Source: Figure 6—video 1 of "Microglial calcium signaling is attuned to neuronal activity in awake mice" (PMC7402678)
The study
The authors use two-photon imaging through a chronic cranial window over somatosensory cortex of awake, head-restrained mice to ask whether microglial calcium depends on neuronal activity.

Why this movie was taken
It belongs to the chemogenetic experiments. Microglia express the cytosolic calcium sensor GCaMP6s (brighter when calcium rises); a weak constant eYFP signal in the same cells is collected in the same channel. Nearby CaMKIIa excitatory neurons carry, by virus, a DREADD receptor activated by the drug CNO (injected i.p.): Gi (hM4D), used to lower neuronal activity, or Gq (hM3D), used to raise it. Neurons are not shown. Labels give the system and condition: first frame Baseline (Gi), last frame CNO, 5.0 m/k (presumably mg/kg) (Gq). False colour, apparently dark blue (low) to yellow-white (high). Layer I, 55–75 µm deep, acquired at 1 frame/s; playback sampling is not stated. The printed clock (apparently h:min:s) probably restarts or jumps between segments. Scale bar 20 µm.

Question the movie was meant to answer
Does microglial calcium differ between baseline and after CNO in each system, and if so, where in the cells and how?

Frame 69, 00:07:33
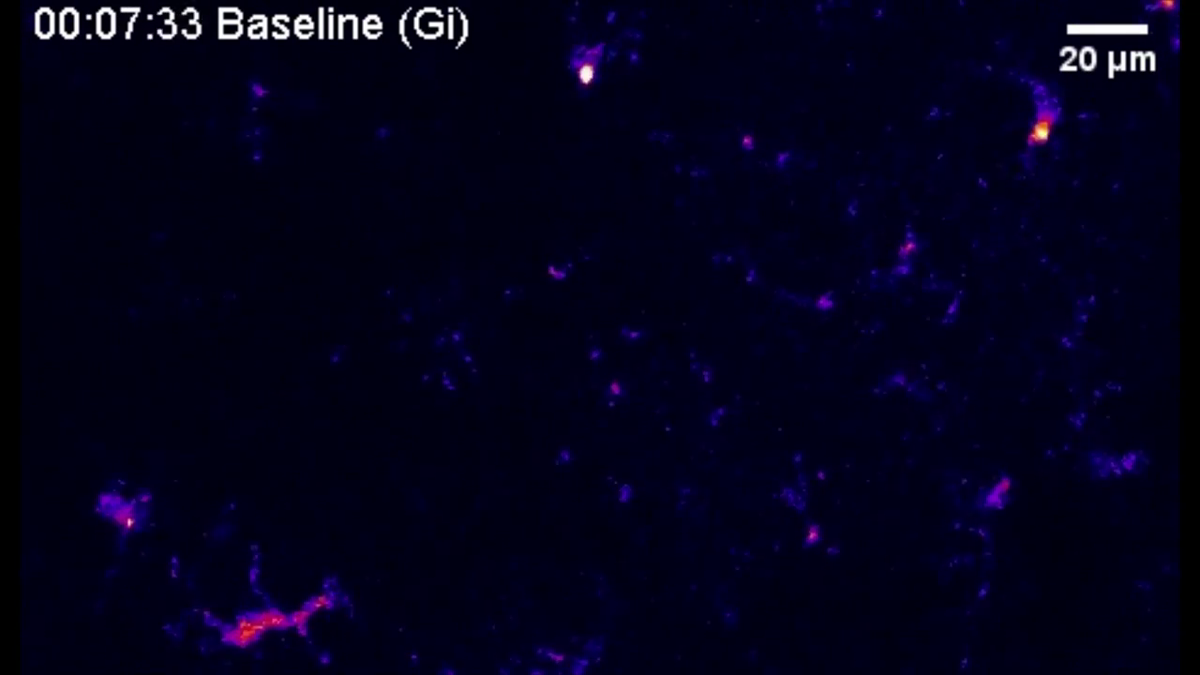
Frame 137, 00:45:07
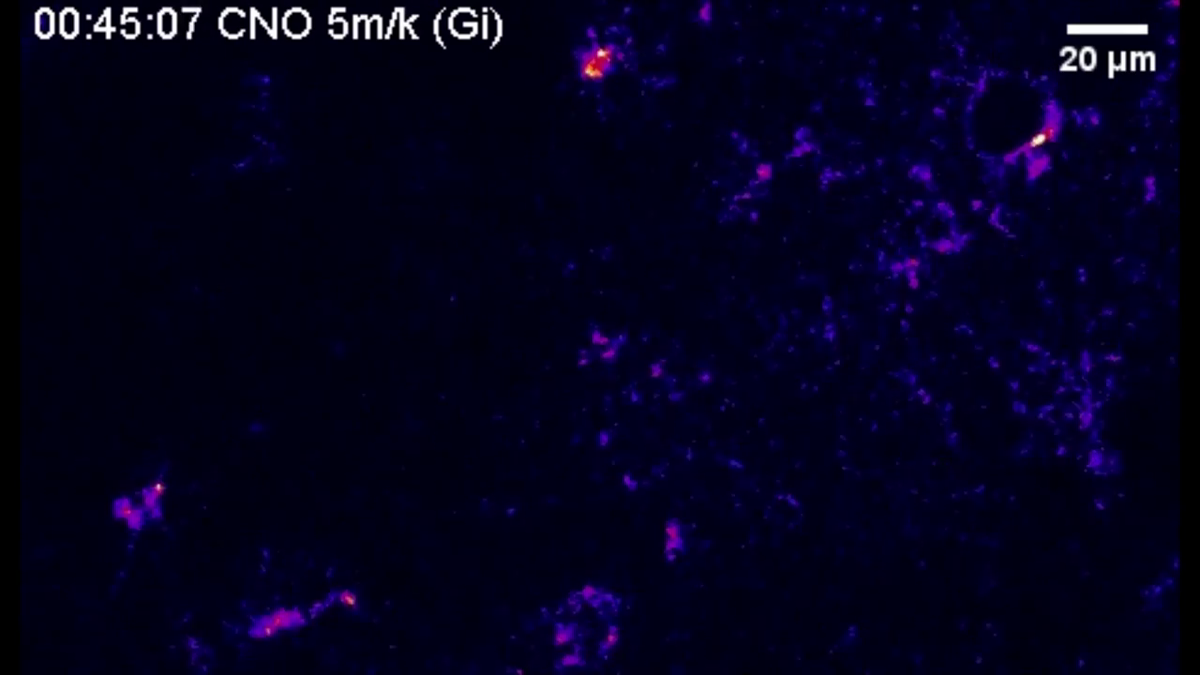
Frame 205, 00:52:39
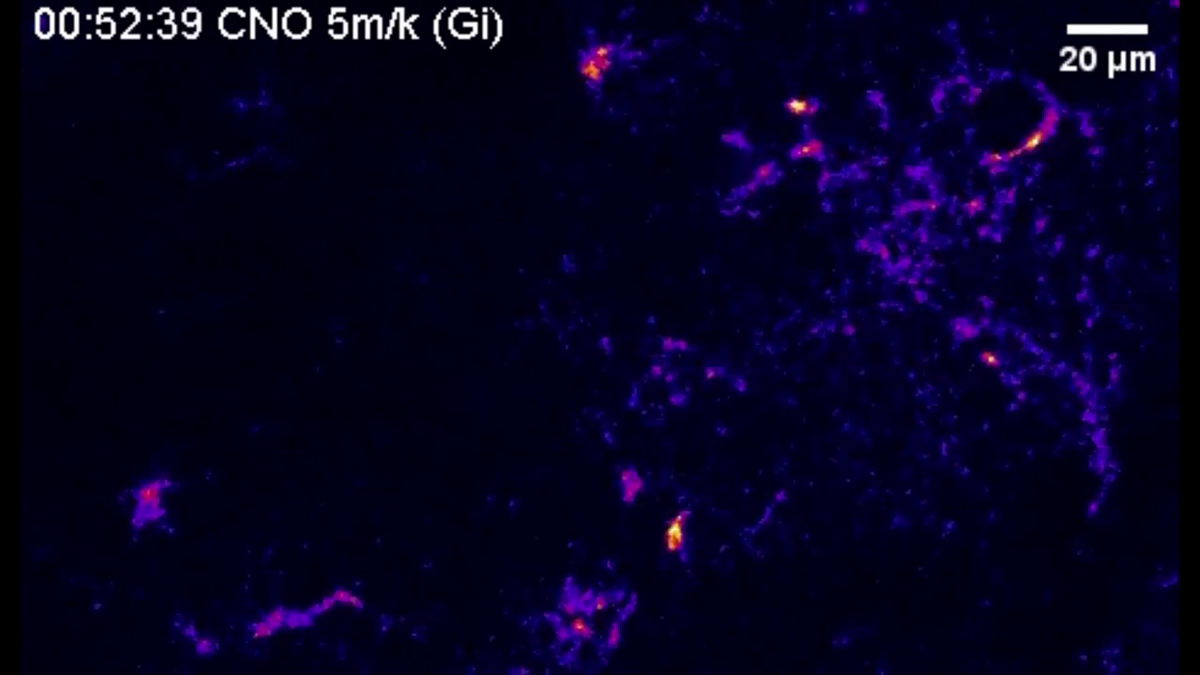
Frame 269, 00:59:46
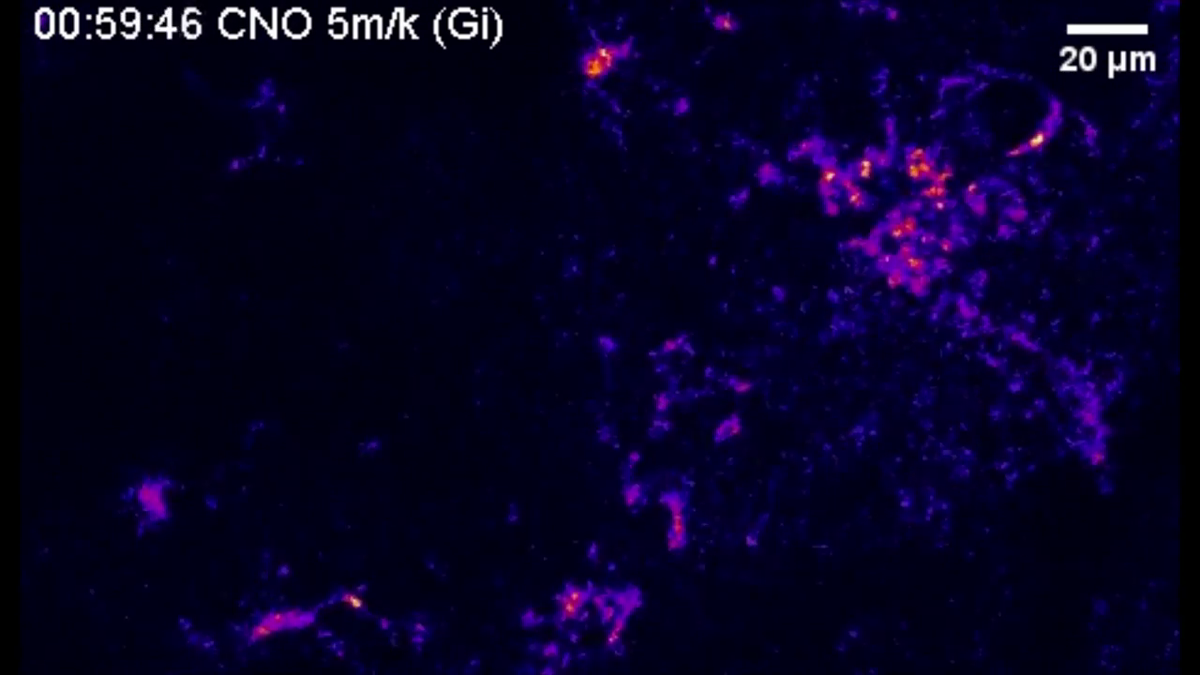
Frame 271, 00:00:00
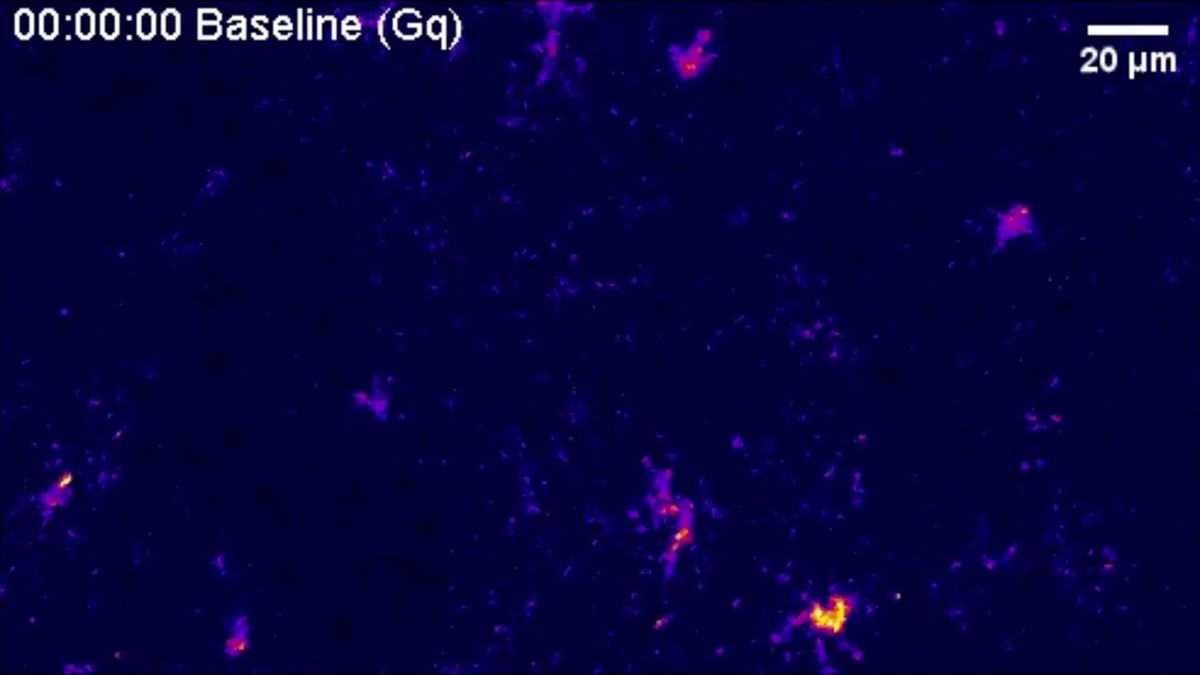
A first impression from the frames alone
Process calcium moves in the same direction after CNO whether excitatory neurons should be quieted or driven. Seen: in both fields few sites flare before CNO. After it, many process sites flare at different times, some recruiting 40-50 µm of branches. Known: Gi and Gq DREADDs should push neuronal activity in opposite directions. Inference: microglia may respond to departure from normal activity rather than to its sign, possibly by different routes such as reduced inhibitory tone with Gi and ATP/ADP release with Gq. A shared cause (drug, injection, time, arousal) would look the same, and there is one field per condition.

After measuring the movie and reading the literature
Microglia brighten when neurons are quieted or driven
In both example recordings (one per receptor) more sites on the fine branches of microglia flare after the drug, whether nearby neurons carry a silencing or an activating receptor; this is the source paper's own headline result, and most of the rise in this movie is at sites that were too dim to see before.

What could not be tested comes first. No movie of the paper shows saline, CNO without DREADD, or neurons in the same field, and no receptor was blocked, so this movie cannot establish cause or route.

The observation holds in 2 of 2 fields. Fine microglial processes flare at few sites before CNO and at many after it, with the silencing receptor (Gi, 121 to 401 of 4800 tiles) and with the activating one (Gq, 94 to 701), at every threshold tried and with cell bodies masked (159 to 539; 166 to 913). The flares are asynchronous. Patches reach about 52 and 73 um, but the Gi baseline already has one of about 40 um.

The example movie overstates the effect. At sites visible throughout, the rise is modest and mixed: onsets per site go from 2.5 to 3.6 and from 1.3 to 1.8, while the share passing a relative-amplitude test falls slightly in Gi (29% to 25%) and rises in Gq (8% to 14%). Most of the gain is at sites dim before. Four of four bright bodies dim across the 30 min gap, occupied area grows four- to six-fold against roughly 11-16% in the paper's area plot, downward excursions also increase, and the Gq field starts creeping up before CNO. Outgrowth, higher resting signal and a small focal shift are probably mixed. The isoflurane movie does not clearly repeat the rise on my count, and the kainate movies have no baseline.

That microglia respond to activity shifts of either sign is the paper's own conclusion: neuronal calcium falls 66% or rises 70%, process calcium rises 133% or 128%, described as a U-shaped curve. The first reader's shared-cause worry is answered in Figure 6I-J, where saline and CNO without DREADD are flat. Those groups rest on three mice per DREADD arm, unblinded analysis, and neurons recorded in other animals and a deeper layer.

Different routes for the two arms are untested. The authors suggest purines for hyperactivity and loss of noradrenergic restraint for hypoactivity, and leave indirect routes open. Reduced inhibitory tone is the first reader's idea only. The nearest other papers opened manipulate microglia themselves (PMC10849959) or measure motility (PMC9946443).

Verdict: real, and already reported, plotted and controlled in the source paper. Nothing in the claim is left as new.

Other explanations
1. CNO itself, injection, arousal or elapsed time. For: same curve in both arms; the movie has no control. Against: saline and CNO-without-DREADD are flat (Fig 6I-J). About 5% as the main cause.
2. Focal or lateral shift at the 30 min gap brings other processes into view. For: four of four bodies dim, occupied area up 4-6x, most gain at newly visible sites. Against: flares are asynchronous; onsets at sites visible throughout still rise somewhat; in the paper dF/F uses each ROI's own baseline and saline is flat. Probably inflates this movie (about 50%); about 5% as the explanation of the group effect.
3. Process outgrowth gives more visible territory, with calcium as companion. For: process area up about 16% and 11%; 72-77% of extending versus 33-38% of stable processes show calcium (Fig 6K-L). Against: growth alone does not make brief flares. Contributor, about 60%; already in the paper.
4. Gi on excitatory cells disinhibits the network, so both arms are hyperactive. Against: layer II/III CaMKIIa calcium falls 66%. Interneurons and layer I were not recorded. About 5%.
5. Slow spontaneous change, as in the Gq creep before CNO. For: its map resembles the CNO map (correlation 0.43), though mid-baseline also gives 0.34. Against: mean rises by a further 15-20% across the splice and flaring tiles about 7-fold. About 3%.

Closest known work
PMC7402678 (opened; source): the same finding, with saline, no-DREADD and dose controls; lacks same-field neuronal imaging and receptor block. Nothing in the claim is left as new. PMC10849959 (opened, passages): Gi-DREADD inside microglia raises process calcium and suppresses norepinephrine transmission; same readout, different manipulated cell; CNO without DREADD had no effect there. PMC9946443 (opened, passages): hippocampal microglial motility changes with neuronal activity; motility, not calcium, and it lists conflicting signs across studies. Liu 2019 and Stowell 2019 (noradrenergic restraint) seen only as citations, not opened.

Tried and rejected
Display offset: background (10th percentile) unchanged across the splice within each arm (2 and 2; 7 and 7), so an offset change is rejected; a gain change cannot be excluded. Within-segment drift: mean residual at segment ends under 1 px. Saturation and duplicates: negligible. Threshold choice: same direction from 8 to 45. Synchronous flash: rejected. Cell bodies driving the count: rejected by masking. 'No change at all at sites visible throughout', my first reading, was dropped after bodies were masked: onsets rise modestly. Pre-CNO Gq creep as the whole explanation: too small. Standard Python colour tables fit worse than the Fire table used.

